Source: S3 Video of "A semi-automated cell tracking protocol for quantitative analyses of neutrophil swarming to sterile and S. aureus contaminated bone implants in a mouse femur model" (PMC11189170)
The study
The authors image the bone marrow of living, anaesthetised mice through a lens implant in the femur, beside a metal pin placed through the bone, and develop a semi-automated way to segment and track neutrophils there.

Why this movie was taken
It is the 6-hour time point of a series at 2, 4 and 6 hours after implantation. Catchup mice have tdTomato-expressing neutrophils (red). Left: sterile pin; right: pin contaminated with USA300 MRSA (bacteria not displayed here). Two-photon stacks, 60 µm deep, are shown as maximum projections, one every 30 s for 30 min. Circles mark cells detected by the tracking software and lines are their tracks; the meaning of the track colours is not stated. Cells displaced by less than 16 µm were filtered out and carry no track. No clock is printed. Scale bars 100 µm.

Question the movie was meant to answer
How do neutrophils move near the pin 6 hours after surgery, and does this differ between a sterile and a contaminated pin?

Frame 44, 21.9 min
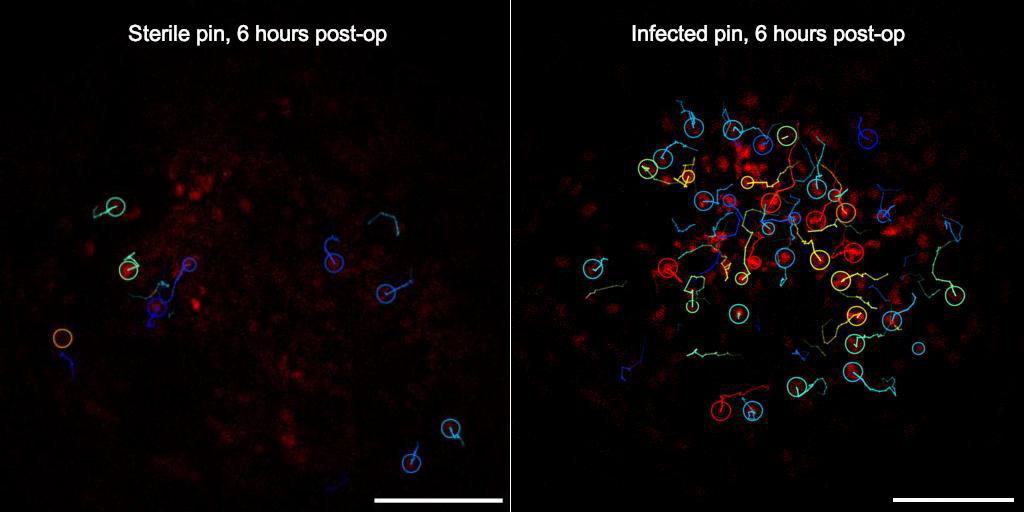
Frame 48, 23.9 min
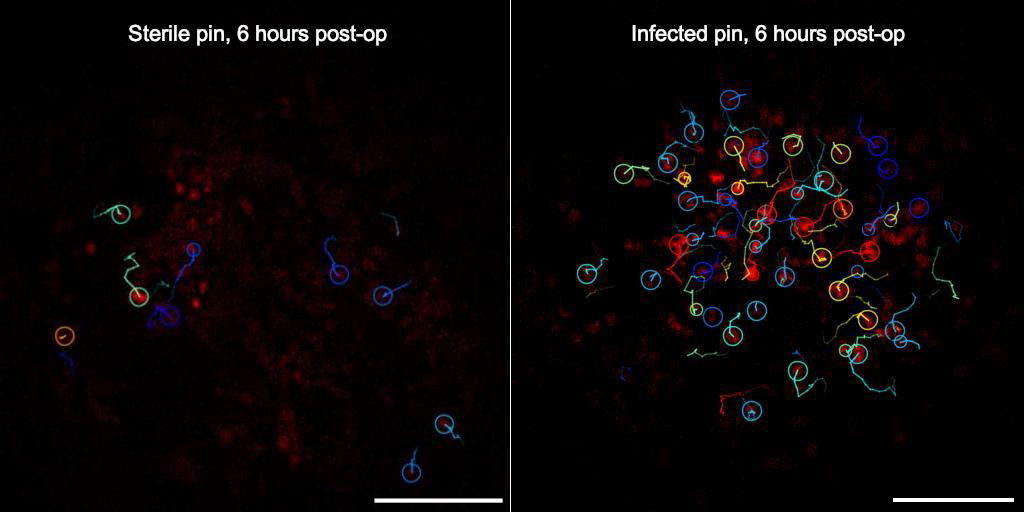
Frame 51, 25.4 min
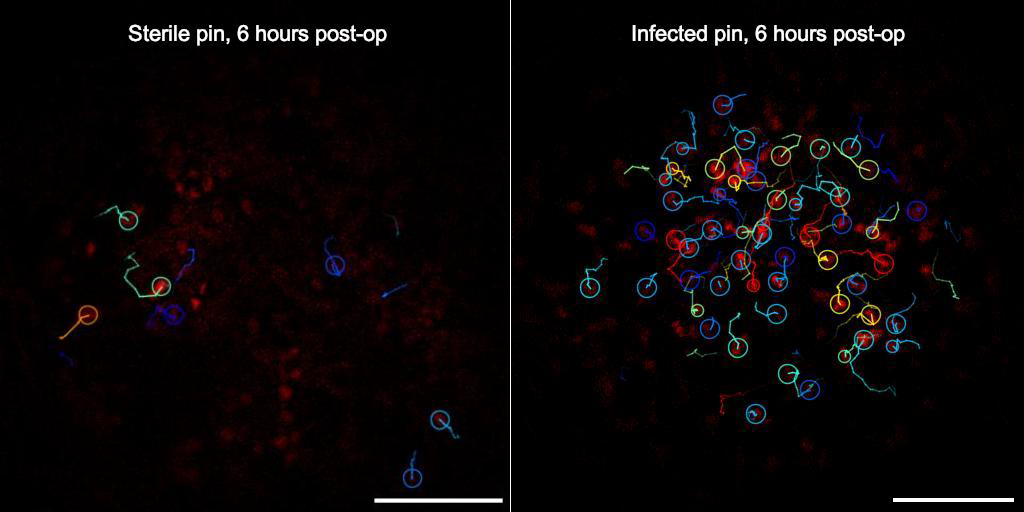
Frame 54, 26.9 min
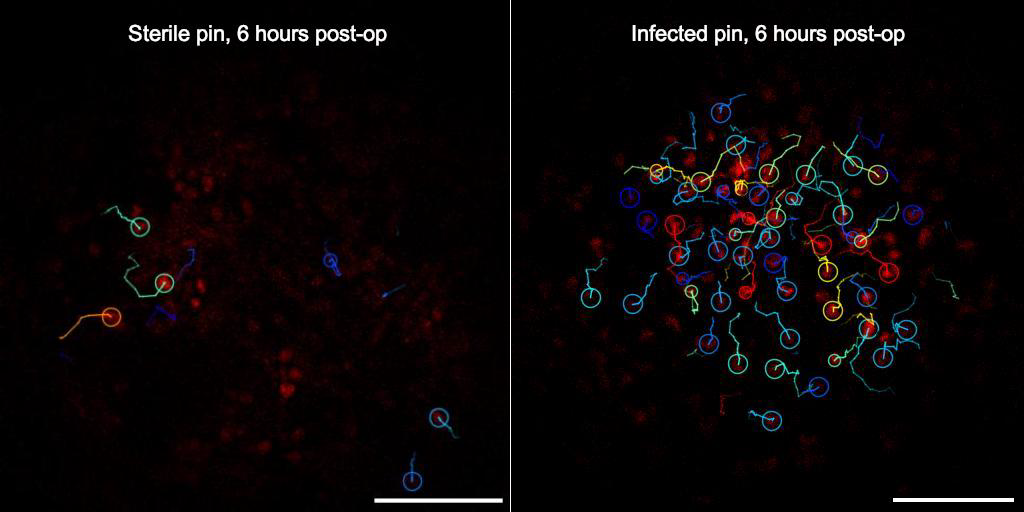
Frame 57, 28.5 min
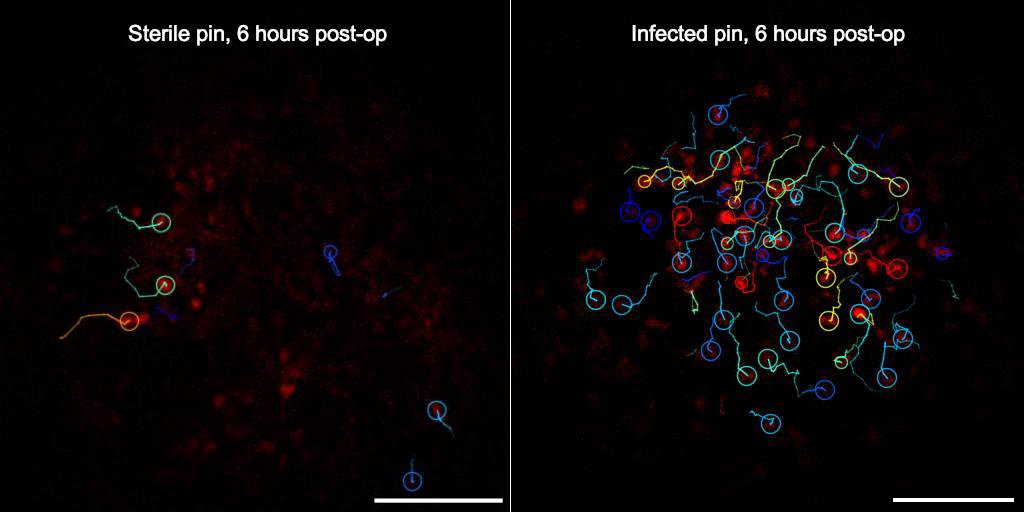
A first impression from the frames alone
Three separated neutrophils leave a slow or paused state within about 3 minutes and move toward the same row. Seen: the middle cell stays almost in place from about 12 to 22.9 min, then advances to the row by 25.4 min. A lower, outer cell is nearly still at 21.9-23.9 min and then starts its fast run. The upper cell only creeps until about 25.4 min and then accelerates. At the start the three span about 100 µm along the row. Other sterile cells farther away do not shift with them. Inference: a shared cue may have switched on or reached them in turn, such as a fresh damage event or a short LTB4-like signal. If so, sterile cells can respond together without bacteria. Three cells could also coincide by chance.

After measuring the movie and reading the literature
Three neutrophils approach a sterile pin, probably coincidentally
Near a sterile bone pin, three of three tracked neutrophils on one side sped up toward the same row of cells within about two minutes, but only one or two had truly paused, two bright neighbours hardly moved, and the overlap is not clearly more than chance, so a shared signal is not shown.

Neutrophils around a sterile injury alternate between waiting and running. The reader saw three on one flank of the sterile pin apparently wake within three minutes and head for one row, and asked whether a shared cue had reached them. No ATP, calcium, LTB4 or cell-death signal was imaged, so the cause is untested.

The runs are real in 3 of 3 cells. Speed toward the row passes 4 µm/min at frames 46 (middle), 47 (lower) and 50 (upper), two minutes apart. Local background shift is at most 0.6 pixels.

The common awakening is weaker. Only the lower cell stands still directly before its run, for about 1-1.5 minutes. Its track begins at frame 44 because the software apparently split one cell: a dim tracked cell crawls up the image until frame 41, and a red blob bridges the gap. It had just been moving at up to 8 µm/min. The middle cell speeds up from about frame 40, along the row, then turns. The upper cell was already drifting inward and ramps up. Arrivals are staggered. Two of two bright untracked neighbours move under 5 µm between frames 45 and 52, although they might be unresponsive or in another plane.

Is the overlap unusual? Among ten curated flank tracks, the largest cluster of rowward onsets is four cells at frames 2-6, not this one; shuffling gives three or more within five frames 86% of the time. That early cluster is imperfect, since some cells were already moving when filming began and the panel drifts slightly then. Wider automatic tests show no excess either (p=0.45; p=0.28). Against my reading, shuffling only these three cells reproduces their triple in just 4-10% of runs. That is borderline for a pattern picked after viewing, and the automatic test has limited power for three cells. Three-cell clusters of starts appear in 1 of 2 other sterile movies, at 2 but not 4 hours, and neither beats its shuffles.

I favour independent stop-and-go cells with overlapping runs (about 75%); a shared cue or relay keeps about 20%. The paper plots these tracks in Fig 3A but reports only whole-track averages; Figs 1, 2 and 4 do not address timing. The nearest opened result is a synchronous wave toward timed sterile wounds in zebrafish (PMC7372224), so even proven coordination would be new mainly in its bone-implant setting. Unfiltered 3D tracks from all sterile mice with a damage reporter would settle it.

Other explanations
Shared transient cue or relay (damage event, LTB4-like pulse, or one cell recruiting another): about 20%. For: 3 of 3 tracked cells, rowward onsets within 2 min, three-cell shuffle P about 0.04-0.10, L and M end close together. Against: 2 of 2 bright untracked neighbours unmoved, M and L moving beforehand, staggered arrival, no excess in the wider tests. Unmoved cells could also be unresponsive or in another plane, so they do not exclude it.
Drift or stage jump: about 1%; residual shift at most 0.6 px.
Tracking or focus artefact as the main cause: about 4%. It does explain much of L's 'pause then start' impression (split at f41/44, dim cell brightening), not the rowward runs.

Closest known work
Nearest opened: PMC7372224 (passages): zebrafish sterile laser wounds give a measured wave of synchronous directed neutrophil motion peaking about 15 min after wounding, by radial speed, with LTB4 and calcium-alarm mechanism. Same: neutrophils starting together toward sterile damage. Differs: many cells, timed wound, mechanism tests. Left as new if true: only the setting, mouse femoral marrow beside an implant at 6 h; here 3 cells, no timed event.
PMC11189170 (opened, source): same cells, tracks plotted, timing not analysed.
PMC8298094 (abstract only): zebrafish swarms begin around a pioneer neutrophil.
PMC9802210 (abstract only): mechanical gut wounds give rapid swarming; infiltration similar in germ-free mice.

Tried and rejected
Duplicates and panel drift; local drift. Automatic onset tests on all tracks and left flank: no excess, but tracks are fragmented. Curated 10-track and three-cell shuffles: wide test no excess, three-cell test borderline. Automatic follow of a row object at (177,272) jumped onto M and was discarded. In the systematic untracked-blob follow, several dimmer blobs jumped to brighter neighbours (for example (141,278) onto M) and were discarded; only the two bright ones count. The (90,247) cell fades after about f54.

